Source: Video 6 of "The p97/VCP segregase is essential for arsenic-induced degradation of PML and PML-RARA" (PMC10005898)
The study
The authors use cultured human U2OS cells in which the endogenous PML gene is knocked out and replaced by YFP-tagged PML (isoform V). They treat the cells with arsenic, a leukaemia drug, and use siRNA or inhibitors to test which cellular proteins influence how PML responds. PML is found in discrete nuclear structures called PML nuclear bodies.

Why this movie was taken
It belongs to a set of siRNA time-lapses. These cells received non-targeting (control) siRNA about two days earlier and 1 µM arsenic for imaging; other movies in the set show the same control siRNA without arsenic, or siRNAs against particular proteins with arsenic. Green is YFP-PML fluorescence; there is no other marker for nuclei or cell outlines. Single panel, widefield, deconvolved, described as maximum projections of 5 planes 2 µm apart. One frame every 15 min for 9.75 h, at 37°C and 5% CO2. Scale bar 5 µm; the '5' in the corner is probably its label, not a clock.

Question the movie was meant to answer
In control-siRNA cells given arsenic, what happens, if anything, to the number, size and brightness of the YFP-PML bodies over time?

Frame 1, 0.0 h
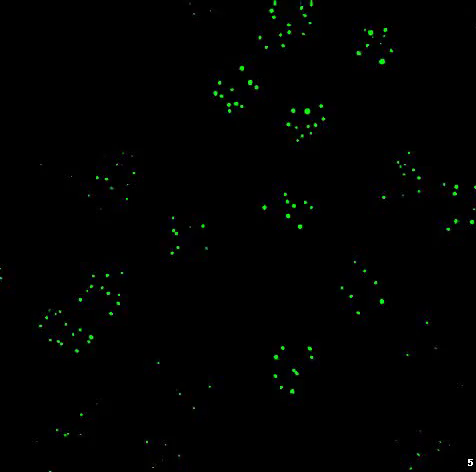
Each cluster of bright dots is the PML nuclear bodies of one U2OS nucleus, whose outline has to be inferred because only YFP-PML is labelled. From other work, PML assembles through its RBCC domain into a spherical shell, and SUMO attached to PML helps recruit partners such as DAXX and SP100, while a mobile pool exchanges with the nucleoplasm. Arsenic binds PML cysteines, driving it into bodies and promoting SUMOylation. The SUMO-targeted ubiquitin ligase RNF4 then ubiquitinates it, and p97 and proteasomes can remove it. The control siRNA should leave this machinery intact, so the movie asks how body number, size and brightness change as recruitment competes with degradation.

Here the cells hold well-separated, mostly compact, rounded bodies, about 8 to 15 in many nuclei, with one or two much larger ones in some. Other cells have only a few small, faint bodies, so PML content probably differs between cells, although focus could contribute. Almost no diffuse nucleoplasmic PML shows, but deconvolution and display contrast could hide a dim pool. This looks like an ordinary PML body pattern with no obvious loss, and serves as the starting point; one frame cannot show whether arsenic has already begun to act.

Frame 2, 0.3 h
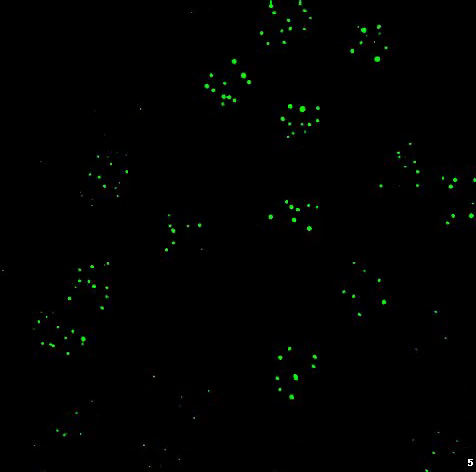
Over the first 15 minutes the PML bodies hold steady. In the well-focused bright nuclei, each body can be matched to itself: three neighbouring nuclei keep the same 11, 11 and 8 bodies, in nearly the same arrangement and with the same large and small members. Whole sets shift together, some in different directions from their neighbours, so the cells are probably crawling or turning their nuclei while chromatin holds the bodies roughly in place.

In one nucleus, two touching bodies now look like a single body. They may have fused, but a small rotation could also overlap them in the projection. In the dim cells, faint bodies weaken or shift, which focus could explain.

In other studies, arsenic alters PML's solubility and SUMOylation within minutes to an hour, whereas RNF4-dependent loss takes hours. Such early chemistry could be under way here without changing body number or size, but YFP-PML alone cannot report it.

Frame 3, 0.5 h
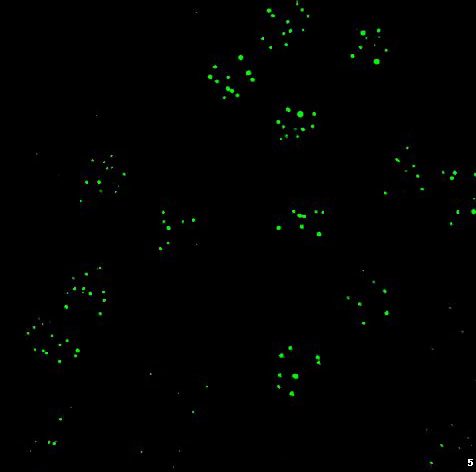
At half an hour the control cells still keep their PML body population: there is no clear gain or loss of bodies, or shared brightening or swelling, beyond frame-to-frame flicker. Three well-focused neighbouring nuclei hold 11, 11 and 8 bodies in both frames, each with its largest members still the largest.

The sets keep drifting and turning as units, consistent with nuclear movement. Within them, some bodies shift relative to one another: in the nucleus with eight, two separate bodies now touch, and a pair in another nucleus draws closer. In a dimmer nucleus, a close pair now appears as one elongated body. These could be encounters that precede fusion, but nuclear rotation could produce the same projection.

Any arsenic-driven transfer of PML from the soluble pool has therefore not visibly enlarged the bodies, and RNF4-dependent removal has not visibly depleted them. Flickering faint bodies are probably crossing focus.

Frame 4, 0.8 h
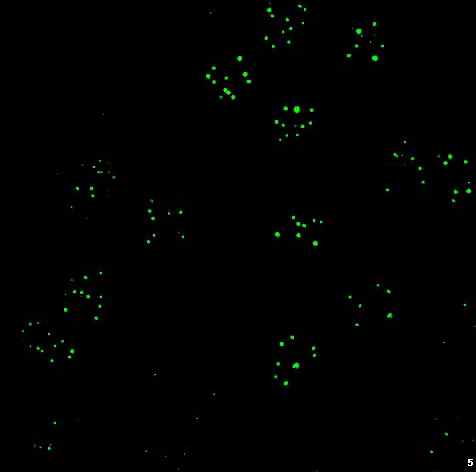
The PML bodies remain stable at about three quarters of an hour, and two pairs of touching bodies have come apart again. In the central nucleus with eight bodies, the adjoining pair now shows a clear gap, and in the nucleus below it, a touching pair has also separated; both nuclei still hold eight. These contacts were therefore passing encounters or overlap in the projection rather than fusion, which weakens the earlier suggestion that they were a prelude to it.

Two well-focused nuclei further up keep 11 bodies each, with the same large members, so neither arsenic-driven recruitment nor RNF4-dependent removal yet outweighs ordinary flicker. A large body in two cells looks more lobed, but a close neighbour or fluctuating signal could explain that.

Nuclei continue to drift and rotate independently, some moving noticeably farther this interval, probably as their cells crawl. The faint bodies that come and go in dim cells are still best explained by focus.

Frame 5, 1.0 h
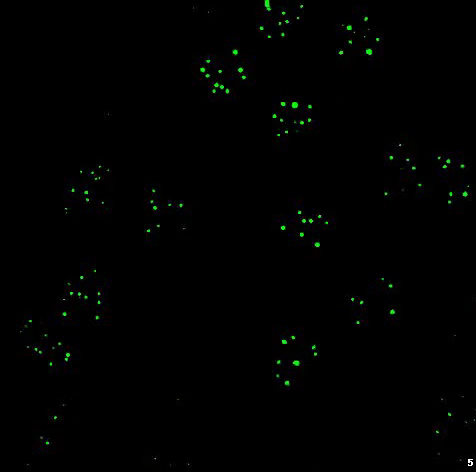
At one hour the brightest control nuclei still maintain their PML bodies, while the dimmer cells begin to lose signal. The two well-focused upper nuclei keep 11 bodies each, the central nucleus and the one below it keep eight each, and the largest members remain the largest. Away from the field edges, the bodies together are about 11% dimmer than at the start, and cells toward the right are about 20% dimmer. That could be the first trace of removal outpacing recruitment, but a decline this small needs to continue before it means more than focus.

Two bodies that touched in the upper nucleus are now more distinct, another contact that did not end in fusion. The lobed large body of the cell to the lower right looks rounder, so that shape was probably fluctuation or overlap rather than lasting remodelling.

The central nucleus turns slightly while its neighbours mostly translate. In a dimmer nucleus, one body brightens while a pair at the opposite side almost vanishes, and opposite changes within one nucleus fit tilting. The topmost nucleus is drifting out of the field, so bodies missing there are not degraded.

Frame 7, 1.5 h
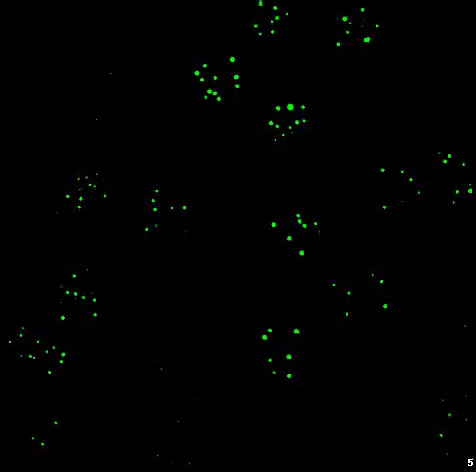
PML is now declining unevenly: the bright nuclei hold their bodies at 1.5 h, but the dimmer cells have lost signal. Away from the field edges about 100 bodies remain detectable of 130 at the start, and their summed brightness is down by about 17%, by roughly a third in cells toward the right. RNF4-dependent removal could show first where bodies are faint, because a small loss takes them below detection, although focus contributes. The two upper nuclei keep 11 bodies each at undiminished brightness. The central nucleus keeps eight, although the one at its right edge has become very faint. That nucleus is rotating steadily, so this body is more likely leaving focus than being degraded.

In the nucleus below, two neighbouring bodies close up until they touch, then appear as one slightly elongated body, lowering its count from eight to seven. PML bodies can fuse on contact, but the pair also swung around as the nucleus turned, and earlier contacts came apart again, so overlap in the projection remains possible. It should count as fusion only if the body stays single. Either way, joining would lower body number without PML being lost.

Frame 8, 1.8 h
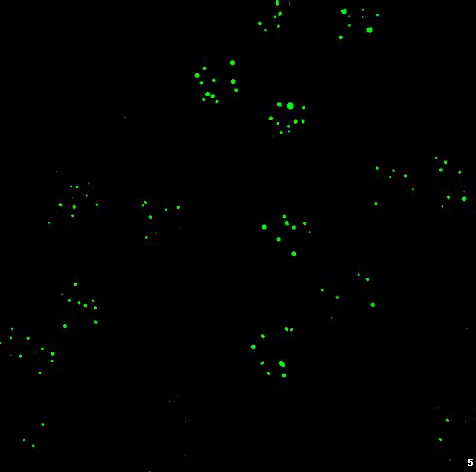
The likeliest fusion so far has come undone at 1.8 h. In the nucleus below the central one, the elongated body now resolves into two distinct bodies with a gap, restoring the count to eight. The joining at 1.5 h was therefore probably a brief contact or overlap in projection as the nucleus turned, rather than a merger. Another large body there has become elongated and two-lobed; it could hide an overlapping neighbour, or be a body changing shape.

The two upper nuclei keep about 11 bodies each and the same largest members, and the central nucleus keeps eight, including its faint edge body, which argues against its degradation. In the dim cell right of centre, one body fades sharply while its two companions persist. Focus is the simplest reading for that body, though removal cannot be excluded.

The bright nuclei thus show no net change, while the dimmer cells stay below their starting brightness, those toward the right at about 60%. Arsenic-driven recruitment has not enlarged bodies across the field; removal may already be thinning the dim cells.

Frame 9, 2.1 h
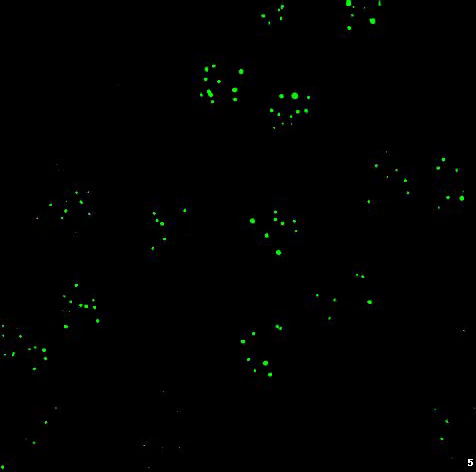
At 2.1 h the bright control cells still maintain their PML bodies, and two bodies that had seemed to be disappearing have recovered. In the dim cell right of centre, the body that faded sharply is again a distinct dot beside its two companions, and the faint edge body of the central nucleus is brighter, keeping that count at eight. Movement through focus explains these two losses better than removal after RNF4 ubiquitination, although exchange of PML molecules could continue unseen.

The left of the two upper nuclei turns noticeably, and two of its 11 bodies now touch as one elongated shape. In the nucleus below the central one, the twice-separated pair touches again, while the two-lobed body looks rounder. Such reversible contacts do not establish fusion. The other upper nucleus keeps its 11 bodies and its dominant large one.

Across the field, summed body brightness remains about a fifth below its starting value, with no fresh drop this interval, and there is no shared growth. Individual recoveries have not restored the dim cells. Bodies are missing from the topmost nuclei because these are leaving the field.

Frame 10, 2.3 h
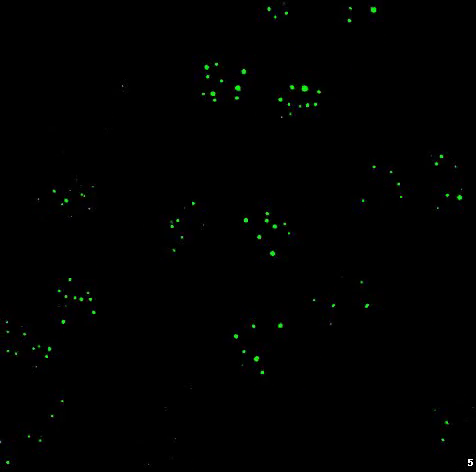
The bright control cells keep most of their PML bodies at 2.3 h, but close pairs now appear as single bodies in three nuclei, so coalescence deserves watching. In the left upper nucleus, the touching pair has become one rounded body, taking the count from 11 to 10. In the nucleus below the central one, the pair that repeatedly met and parted is again a single, fairly bright body, about as bright as the touching pair was. Fusion and overlap both predict that, so these singles need to persist. A small pair in a cell right of centre also reads as one.

Signal is falling again as well. Away from the field edges the bodies' summed brightness is down to about three quarters of the start, about half in cells toward the right, and the nucleus below the central one dims by about a fifth in this interval. Joining would not lower total brightness, so removal of PML is now a serious possibility beside focus.

The right upper nucleus loses only its faintest body, leaving 10, and the central nucleus keeps eight. The dim nucleus left of centre rearranges markedly, probably by rotating or tilting.

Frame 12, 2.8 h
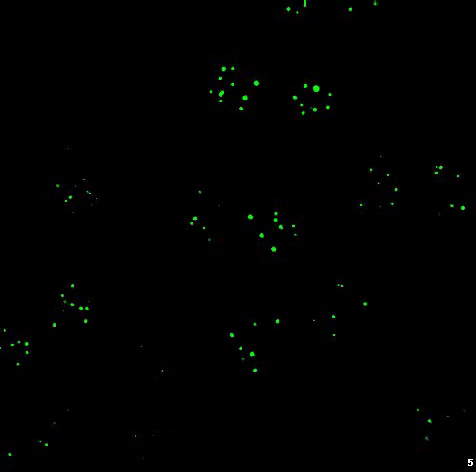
PML continues to decline in the weaker control cells at 2.8 h, and joining of bodies also looks more plausible. Summed brightness away from the field edges is about two thirds of the start, and the nucleus below the central one has fallen to the same fraction as its bodies dim together. Net removal, as expected from arsenic acting through SUMO-targeted ubiquitin ligases, could do this; joining alone would conserve brightness.

In the dim nucleus left of centre, a weaker body meets its brighter neighbour, forms a two-lobed shape, then appears as one rounder, brighter body. That sequence fits coalescence, though this nucleus is also turning strongly, so overlap remains possible. The nucleus below the central one stays at seven bodies, so its joined pair has not separated again over half an hour.

In the left upper nucleus the count stays at 10, with one body now clearly elongated, perhaps a pair or an incomplete merger. The right upper nucleus falls to about nine as its faint lower bodies fade or close up with neighbours, while its dominant body persists. The central nucleus keeps its full brightness and its edge body fades and returns, so focus still explains some individual changes.

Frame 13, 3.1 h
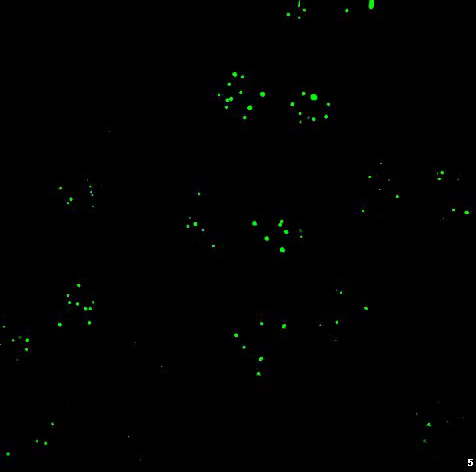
The brightest control nuclei hold their PML bodies at 3.1 h, while cells toward the right fade further, to about 40% of their starting brightness, so the decline now continues across several cells. Dim cells to the left are also well below the start. Removal after arsenic is becoming the better explanation for the overall trend, although single dots can still blink through focus, and faint bodies in lower-left cells brighten.

Many contacts part again. In the left upper nucleus, the elongated body separates into two adjoining bodies, restoring the count to 11. The apparent joining at 2.3 h was therefore contact or overlap, not lasting fusion. In the dim nucleus left of centre, a faint body now lies beside the one thought to have coalesced, which weakens that reading too. Meanwhile, the central nucleus keeps eight, with its upper pair newly touching.

The right upper nucleus holds nine, including its dominant large body, and the central nucleus is as bright as at the start. The nucleus below it drops to six as its faintest body disappears; its joined pair stays single, and the nucleus as a whole is about 40% dimmer than at first.

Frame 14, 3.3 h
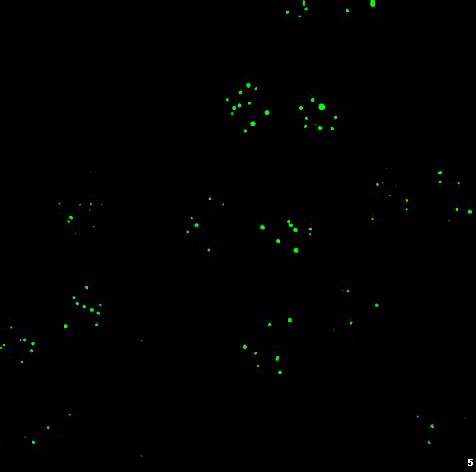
The decline pauses at 3.3 h as several small PML bodies reappear, but only part of the lost signal returns. The nucleus below the central one regains a faint body, returning to seven, and small dots brighten in the cells at the far right. The central nucleus's two edge bodies are stronger, keeping its count at eight. Passage in and out of focus fits these quick reversals better than degradation followed by reassembly within 15 minutes. The cells toward the right nevertheless remain below half their starting brightness, and the larger bodies of the nucleus below the central one have together dropped to about half. Recovery of single dots therefore does not argue against gradual removal of PML from whole nuclei.

Close bodies again come apart. In the left upper nucleus the touching pair now has a gap, keeping 11, and pairs elsewhere also separate or resolve. Chromatin probably keeps many neighbours apart, so contact rarely leads to merging. The central nucleus's upper pair instead closes on a third body in a chain. The right upper nucleus keeps its dominant body and eight clear ones in all, with a ninth barely visible. There is still no shared enlargement.

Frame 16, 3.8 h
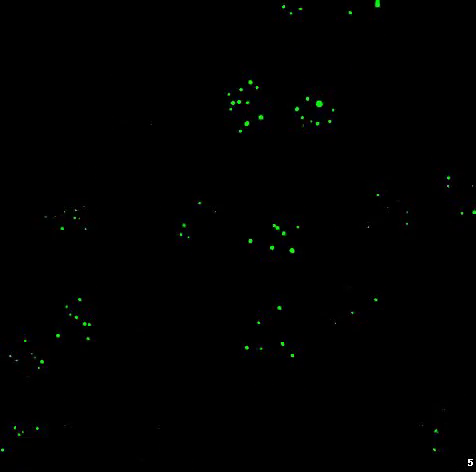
The control cells lose PML signal across much of the field by 3.8 h. Away from the edges, roughly 70 of the original 130 bodies are still detectable and their summed brightness is a little over half. Cells toward the right have dropped to about a quarter of their start, and several of their dots weaken together. In the matching no-arsenic control-siRNA movie, body number and brightness do not fall over this time, so an arsenic effect is more likely than bleaching. Removal through RNF4 would fit but is not reported directly.

Large bodies persist in the two upper nuclei, not everywhere: in the nucleus below the central one, large and small bodies dim together to about half, and the count drops to six as the faintest disappears. The central nucleus drops from eight to seven as one of its edge pair fades or merges from view.

Focus and rotation still explain individual changes. In the dim nucleus left of centre, a lower body disappears while another appears and brightens. A nucleus toward the lower left dims two bodies, then regains them. The left upper nucleus keeps 11 bodies and the right one about nine. The central nucleus's chain has not merged: the third body stands apart again.

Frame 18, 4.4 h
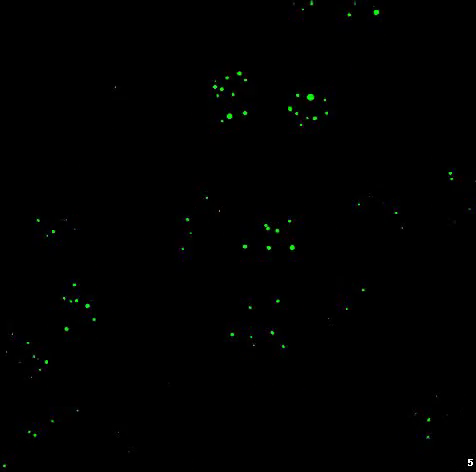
By 4.4 h the control cells have lost nearly half of their summed PML body brightness, and most of the dim cells have not recovered. Cells toward the right are down to about a sixth of their start, and the far-left nucleus loses several more faint dots. This sustained, multi-cell decline fits removal of PML in arsenic better than focus, which should restore as many bodies as it hides.

The bright nuclei decline less. The right upper nucleus keeps nine bodies as its faintest brightens steadily, and the left upper nucleus holds 11 at about four fifths of its starting brightness, one small body having dimmed. The central nucleus keeps seven, its eighth appearing only as a trace midway. The nucleus below it regains a faint body, returning to seven, yet its bodies together have dimmed to under half, its largest included.

In the lower-left nucleus, two adjoining bodies touch and then become a single larger one, reducing eight to seven. This order fits fusion, but similar joinings have reversed.

A large body reappears in a topmost nucleus as it drifts back into the field. At the far-right edge, one body moves out of view while another is fading.

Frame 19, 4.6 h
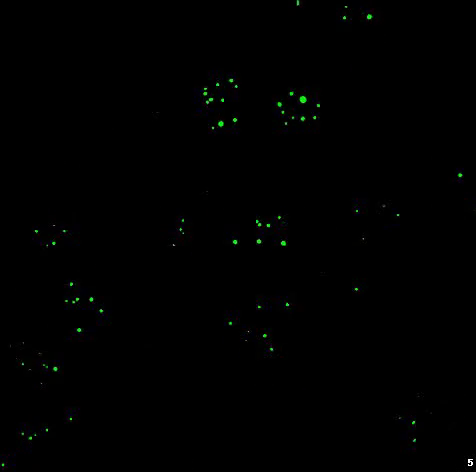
The control cells hold roughly level over this interval, at a little over half their starting PML body brightness, so loss pauses in most nuclei without reversing. The exception is the nucleus below the central one, whose bodies dim to about a third of the start. The left upper nucleus keeps 11 bodies, its dimmed small one bright again. The right one keeps nine and its dominant body, and the central nucleus keeps seven, with only a trace of the eighth.

The likely fusion in the lower-left nucleus passes a first test: its count stays at seven while the nucleus turns, though one interval is not enough to prove merger. At the far right a touching pair now appears as a single rounded body, a new candidate that could equally be overlap.

Dim cells change in opposite directions. Left of centre, two upper dots nearly vanish while a lower dot gains a small neighbour, and right of centre one dot of a pair disappears; the far-left and lowest-left cells brighten faint dots instead. Nuclear tilting through focus fits this short-term mixture, whereas the lasting deficit in these cells points to PML being removed.

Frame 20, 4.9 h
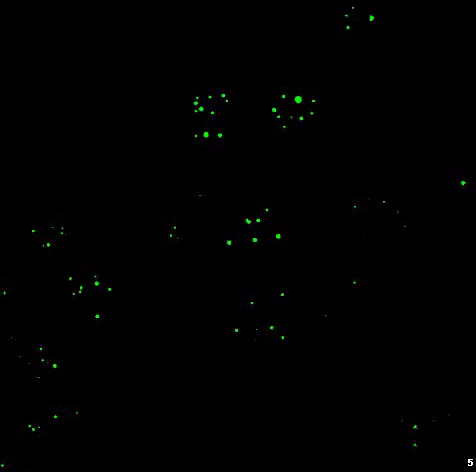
Halfway through the movie, at 4.9 h, the control cells have lost about half of their PML body signal: away from the field edges about 70 of 130 bodies remain detectable, with half the summed brightness. In the no-arsenic control-siRNA movie neither falls, so the loss most likely reflects arsenic. Cells toward the right keep only about a tenth of their signal. The bright nuclei resist it more: the left upper nucleus holds 11 bodies, its closest pair now clearly apart, and the right one holds nine with its dominant body, both at about four fifths of starting brightness.

The lower-left nucleus turns strongly, and a small body now stands beside one of its large ones, restoring the count to eight. This weakens the fusion favoured at 4.4 and 4.6 h, since nuclear rotation can expose a body that had been hidden. The far-right body looks rounder than before, so its joining still stands. The central nucleus also rotates, and its upper pair draws into one two-lobed body, another contact to be tested. Its eighth body shows no trace.

In the nucleus below, all the bodies are now weak, together about a third of their starting brightness, and a lower dot vanishes left of centre.

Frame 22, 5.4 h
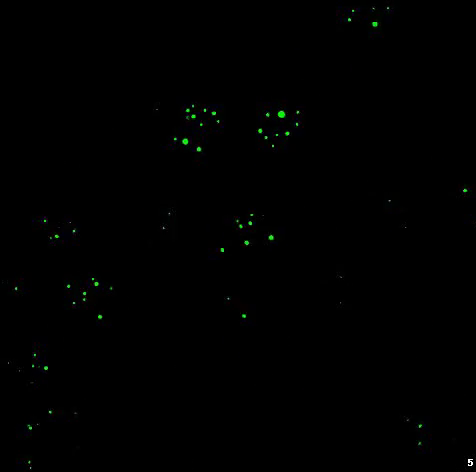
The nucleus below the central one completes a fade that has run for hours. Its PML bodies had already dimmed to about a third of their starting brightness; now they draw closer together and fall from about six to two in half an hour, leaving one compact body and a faint one. Continued removal of PML, as expected from RNF4 and related ligases in arsenic, fits the long decline. The last step is faster than before, so the cell may also be rounding up or lifting out of focus. Mitosis is possible, but in other work mitotic PML bodies aggregate into fewer, larger bodies that persist [PMC6721746], and the remaining body here does not hold the missing signal.

Its bright neighbours decline more slowly: the upper nuclei keep 11 and nine bodies and their largest members, at about four fifths of starting brightness. The central nucleus's two-lobed body splits again, giving seven plus a returning trace of the eighth, and its bodies together are about a quarter dimmer than at the start. Pairs in the lower-left nucleus appear single midway, then separate, restoring eight.

Dim cells left and right of centre are nearly empty, the end of a steady loss rather than a flicker.

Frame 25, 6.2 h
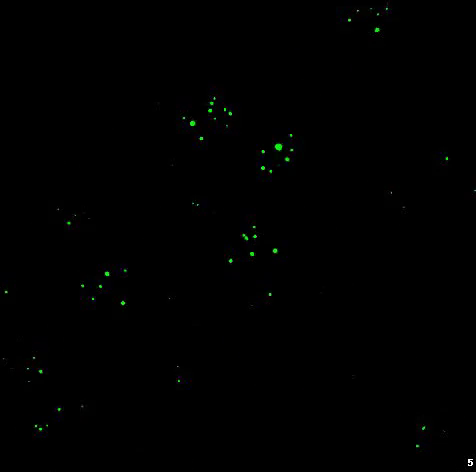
The nucleus below the central one has now lost its familiar PML bodies entirely: it is empty at 5.6 h, then a dot appears near its former place at 5.9 h, joined by a faint neighbour. This could be a last body of that nucleus coming back into focus. At about the same time, one and then two dots appear to its lower left. Mitosis with two daughter cells is one reading, but a dim cell with a few faint bodies lay in that same area during the first three hours, so its bodies returning to focus explain these dots more simply. No chromatin marker can decide.

The interphase nuclei keep losing PML. Summed brightness away from the field edges is about 40% of the start. The left upper nucleus goes from 11 to ten and the right from nine to seven plus a trace, dimming to about 60 and 70% of their starting signal, while their largest bodies persist and are, if anything, brighter. Small bodies are thus going first there, as gradual removal could produce.

The lower-left nucleus falls from eight to six as two close pairs become single, suggesting overlap or fusion instead. The central nucleus keeps seven, while dim cells on both sides fade further.

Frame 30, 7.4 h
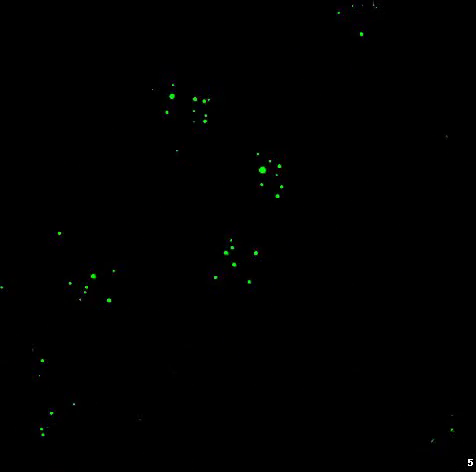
The bright control nuclei largely hold their remaining PML bodies to 7.4 h, so loss there is slow, while the dim cells approach emptiness. The right upper nucleus returns to nine and now shows eight, its dominant body unchanged; the left one moves abruptly as a unit but keeps ten. Both have lost signal since the start, to about 70 and 60%. The lower-left nucleus regains a seventh as neighbours resolve. Away from the field edges, about a third of the original bodies remain detectable.

The central nucleus offers a good fusion candidate: its upper pair becomes one larger body by 6.4 h, as bright as the two were together, and stays single for an hour. A body at its lower edge from 6.9 h could be the missing eighth returning to focus. A dot lay just below this nucleus shortly before, however, so it may instead be the last body of the nucleus that faded there.

The dots to the lower left fade instead of strengthening, which gives no support to daughter cells.

Dim cells toward the right and left of centre are almost dark. Removal of PML shows as disappearance there because they began with little, whereas brighter nuclei have more to lose.

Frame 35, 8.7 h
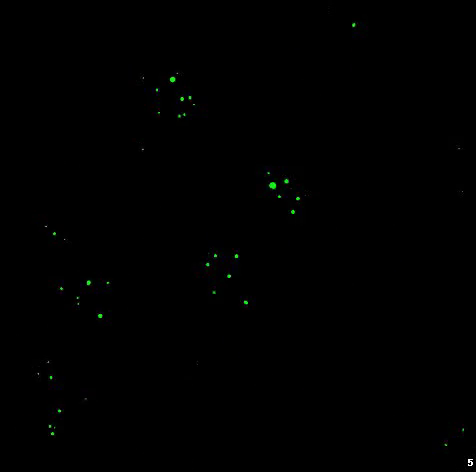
The two upper nuclei still hold their dominant PML bodies at 8.7 h while their smaller bodies thin out, as gradual removal after arsenic could produce. The right upper nucleus goes from eight clear bodies to six: one small body dims, and another closes on a brighter neighbour before only one is seen, so contact or overlap may explain part of the loss. Its dominant body is unchanged.

Large size does not protect bodies everywhere. In the central nucleus all the bodies are weakening, its largest to about two thirds of its starting brightness. Its faint upper body disappears, returns, then fades to a trace, leaving six including the one at its lower edge. Its joined pair dims with the rest.

Some changes still reverse, pointing to focus and rotation. The left upper nucleus shows about seven bodies at 7.7 h but nine by 8.7 h, though its summed brightness keeps falling. The far-left cell's main body almost vanishes at 8.2 h, then recovers with two faint companions.

The lower-left nucleus again has six. Faint dots appear below the central nucleus, then nearly vanish, so they do not rescue the mitosis reading. Topmost losses may partly reflect exit from the field.

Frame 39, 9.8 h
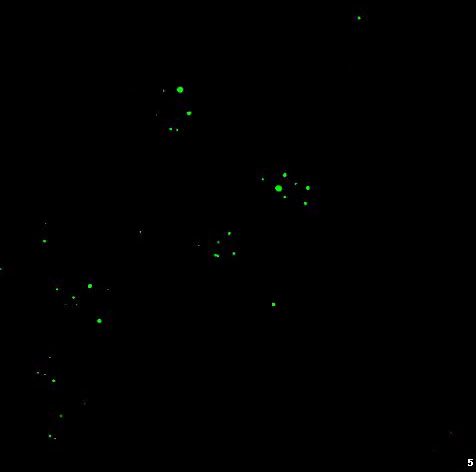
Over nearly ten hours in arsenic, the control cells have lost most of their PML: away from the field edges about 36 of 130 bodies remain, with roughly a quarter of the summed brightness. The matching no-arsenic movie keeps its bodies and is, if anything, brighter, so bleaching and ordinary focus drift are unlikely to be the main cause. Similar cells in later work also lose body number and PML intensity over 15 h in arsenic [PMC12002637].

The left upper nucleus now has about six bodies and the right one seven, against 11 each at the start, with both dominant bodies still strong. Elsewhere large bodies faded too: the central nucleus keeps under a third of its signal and its largest body about half. Gradual removal through RNF4 and related ligases is the expected cause, but YFP-PML does not show which enzyme acts.

In the left upper nucleus two neighbours approach, touch from 9.2 h, then appear as one body, too late to test for fusion. The right one regains a small body at 9.0 h and keeps it, so that loss was not degradation. The central nucleus moves away from the body at its lower edge, which was therefore probably another cell's. Dots in the lower-right cell fade to traces. The lower-left nucleus keeps six.

